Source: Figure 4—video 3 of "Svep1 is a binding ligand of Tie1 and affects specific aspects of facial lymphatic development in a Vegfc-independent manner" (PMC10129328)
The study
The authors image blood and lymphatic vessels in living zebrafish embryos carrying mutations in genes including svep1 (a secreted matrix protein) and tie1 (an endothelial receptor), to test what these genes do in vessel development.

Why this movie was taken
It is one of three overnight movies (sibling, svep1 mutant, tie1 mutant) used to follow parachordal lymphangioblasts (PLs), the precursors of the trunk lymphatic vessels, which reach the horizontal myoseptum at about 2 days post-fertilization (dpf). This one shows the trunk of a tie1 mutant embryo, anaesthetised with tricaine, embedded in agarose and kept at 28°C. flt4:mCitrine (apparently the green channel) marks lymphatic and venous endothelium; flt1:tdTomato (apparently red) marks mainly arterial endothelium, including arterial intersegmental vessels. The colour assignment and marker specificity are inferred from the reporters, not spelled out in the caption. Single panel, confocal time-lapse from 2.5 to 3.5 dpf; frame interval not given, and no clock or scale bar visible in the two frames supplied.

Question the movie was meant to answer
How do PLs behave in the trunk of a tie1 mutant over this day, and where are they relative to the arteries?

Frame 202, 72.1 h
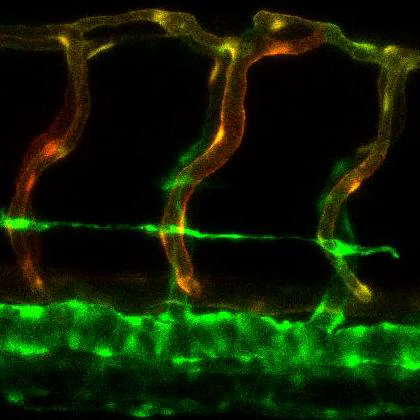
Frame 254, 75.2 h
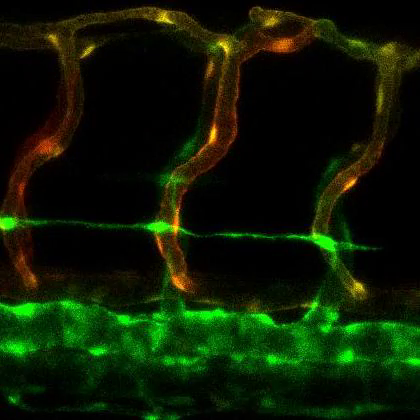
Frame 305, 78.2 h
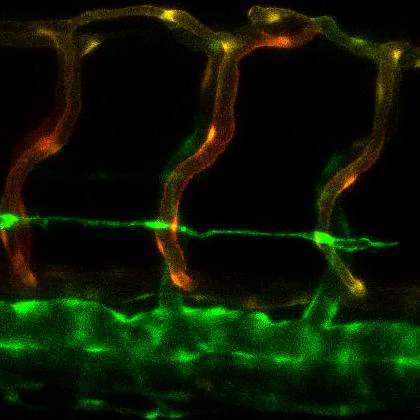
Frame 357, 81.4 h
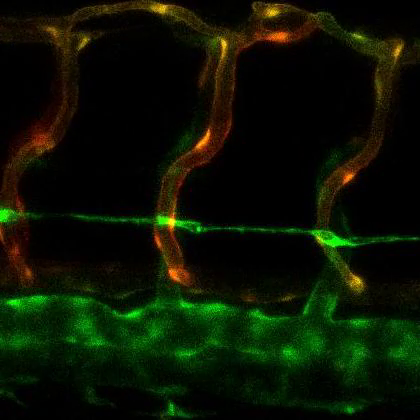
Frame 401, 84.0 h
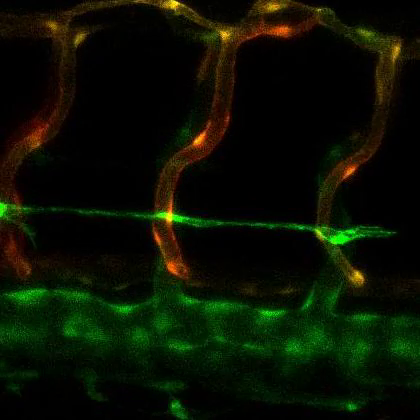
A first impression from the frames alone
The far PL twice leaves a ring-like flt4-positive loop on the artery when its body moves past it. Around 71.6-73.0 h the far PL body sits just beyond its vessel, and a looped, dark-centred remnant of the cell stays over the vessel. A similar ring returns at the same place from about 79.2-79.9 h to about 83.3 h, again while the body is displaced outward. Between these episodes (about 74.4-78.5 h) the body lies on the vessel and is solid. My notes described only the later dark centre. The recurrence at one place and in one cell position suggests a retained adhesive footprint or a partial wrap around the artery: the PL can grip the artery but does not convert grip into travel along it. A vacuole, an early lumen pocket or two overlapping protrusions are alternatives.

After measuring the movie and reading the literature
Ring on artery is probably a cell flap
In one tie1 mutant fish, one lymphatic precursor cell repeatedly shows a small green ring over the edge of the artery beside it; similar bright-edged flaps occur in a normal sibling and a svep1 mutant, so the ring is more likely part of an ordinary spread-out cell than a sticky footprint, though neither has been tested directly.

What could not be tested comes first: this is a flat, two-colour movie without membrane, nuclear or adhesion labels, so whether the cell grips the artery is untested. Everything about the artery ring concerns one of three lymphatic precursors (PLs) in one tie1 mutant.

The ring is there. After removing repeated frames, a dark-centred green loop lies over the vessel's inner edge in 17 of 65 distinct images from f133 on. It stays at x = 317-325 while the body lies further out. It appears in 0 of 30 images with the body on the vessel and 17 of 35 with the body displaced, but with the slow drift of position respected the link is not established (p = 0.2).

Three facts count against a footprint. The ring collapses when the body is furthest away (f210-223) and returns as it comes back. The same cell shows loops clear of the vessel in seven images (f279-309, f399, f403; seven earlier ones touch the outer wall and are not counted). And bright-edged, dim-centred lobes are seen by eye in 5 of 8 PLs: two of three here, two of three in the sibling, one of two in the svep1 mutant. The lobes are therefore not a mutant trait.

I favour a thin, bright-edged part of the cell (about 55%, inferred). Several results cut against it. With the body on the vessel the ring site is only partly covered (median 54% bright, mostly not clipped); three of 30 such images leave it mostly uncovered without a ring; and displaced images without a ring are as uncovered as those with one. So uncovering alone does not explain it. The ring's left rim is redder (0.33-0.37) than the off-vessel loops (0.08) though far below vessel wall (1.07), so overlap with the wall may close the loop (about 20%). In favour of a contact (about 12%): the ring holds its place, the svep1 PL has a loop at its artery's edge, and no small artery-edge ring was seen in the sibling.

The source paper's Figure 4 and both its supplements show the failure to climb and horizontal tracks, and no ring is reported. The nearest paper opened, PMC9042226, describes PL-derived cells extending and withdrawing protrusions towards arterial mural cells. What is left as new is a description of one cell's loop. Z-stacks with membrane, nuclear and adhesion labels, scored blind at matched body positions in all genotypes, would decide.

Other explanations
1. Overlap with the vessel wall or the neighbouring PL's process closing a false loop in projection, about 20% (raised). For: left rim red/green 0.33-0.37, between process (0.17) and wall (1.07); the neighbour's process ends there. Against: any PL part lying over the vessel would gain red too, so this does not separate them; the rim changes shape from image to image.
2. Adhesive footprint or partial wrap (first reader), about 12%. For: fixed place while the body moves; an artery-edge loop also in svep1 and none seen in the sibling. Against: collapses at the largest displacement (f210-223); absent in 18 of 35 displaced images; p = 0.2. Grip, force and failure to travel were not measured.
3. Vacuole or early lumen, about 6%. For: round at f334 and f364-386. Against: comes and goes; no lumen marker.
4. Nucleus as dark centre, about 5%. For: size and shape late. Against: elongated loops also occur on the other side of the body, two in one image (f304); no nuclear marker.
5. Compression or repeated-frame artefact, under 2%: seen in 17 distinct images with changing shape.

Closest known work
Nearest opened: PMC9042226 (passages). Same cells and stage in normal fish: LECs leaving the myoseptum 'dynamically extended and regressed protrusions' towards mural cells on arterial ISVs. Differs: no dark-centred loop in the passages read, no tie1 mutant. Left as new: only the description of a bright-edged loop returning at one place on the artery edge in one tie1 PL.
PMC10129328 (source, opened): same movie and migration failure; no ring.
PMC10281526 (opened, passages): SVEP1-Tie1 drives LEC migration and is poor at supporting adhesion and spreading in culture; no ring.
PMC6119192 (opened, passages): oscillating junction-based lamellipodia in blood endothelium, median 6 min, far faster than this.
PMC10497540 (abstract only): protrusions coiling around fibres; relevant only to the wrap reading.

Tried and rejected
Automatic hole counts in the other movies: vessel lumens dominate (49 of 89 sibling far-vessel images). Green-minus-red images: too blurred by compression. Does the ring follow the body's trailing edge or stay fixed: Spearman 0.36, p = 0.14, undecided. First artery landmark jumped, replaced by drift correction. Full covering by saturated body: rejected as stated in my first version, only partial. My earlier 'two loops at once' at f300: wrong, only f304. My earlier use of all 14 outer holes as off-artery: narrowed to 7. My earlier 'hints only' for svep1: replaced by a clear loop. The picture in a check and the crop in a check were cut too low and are unused.

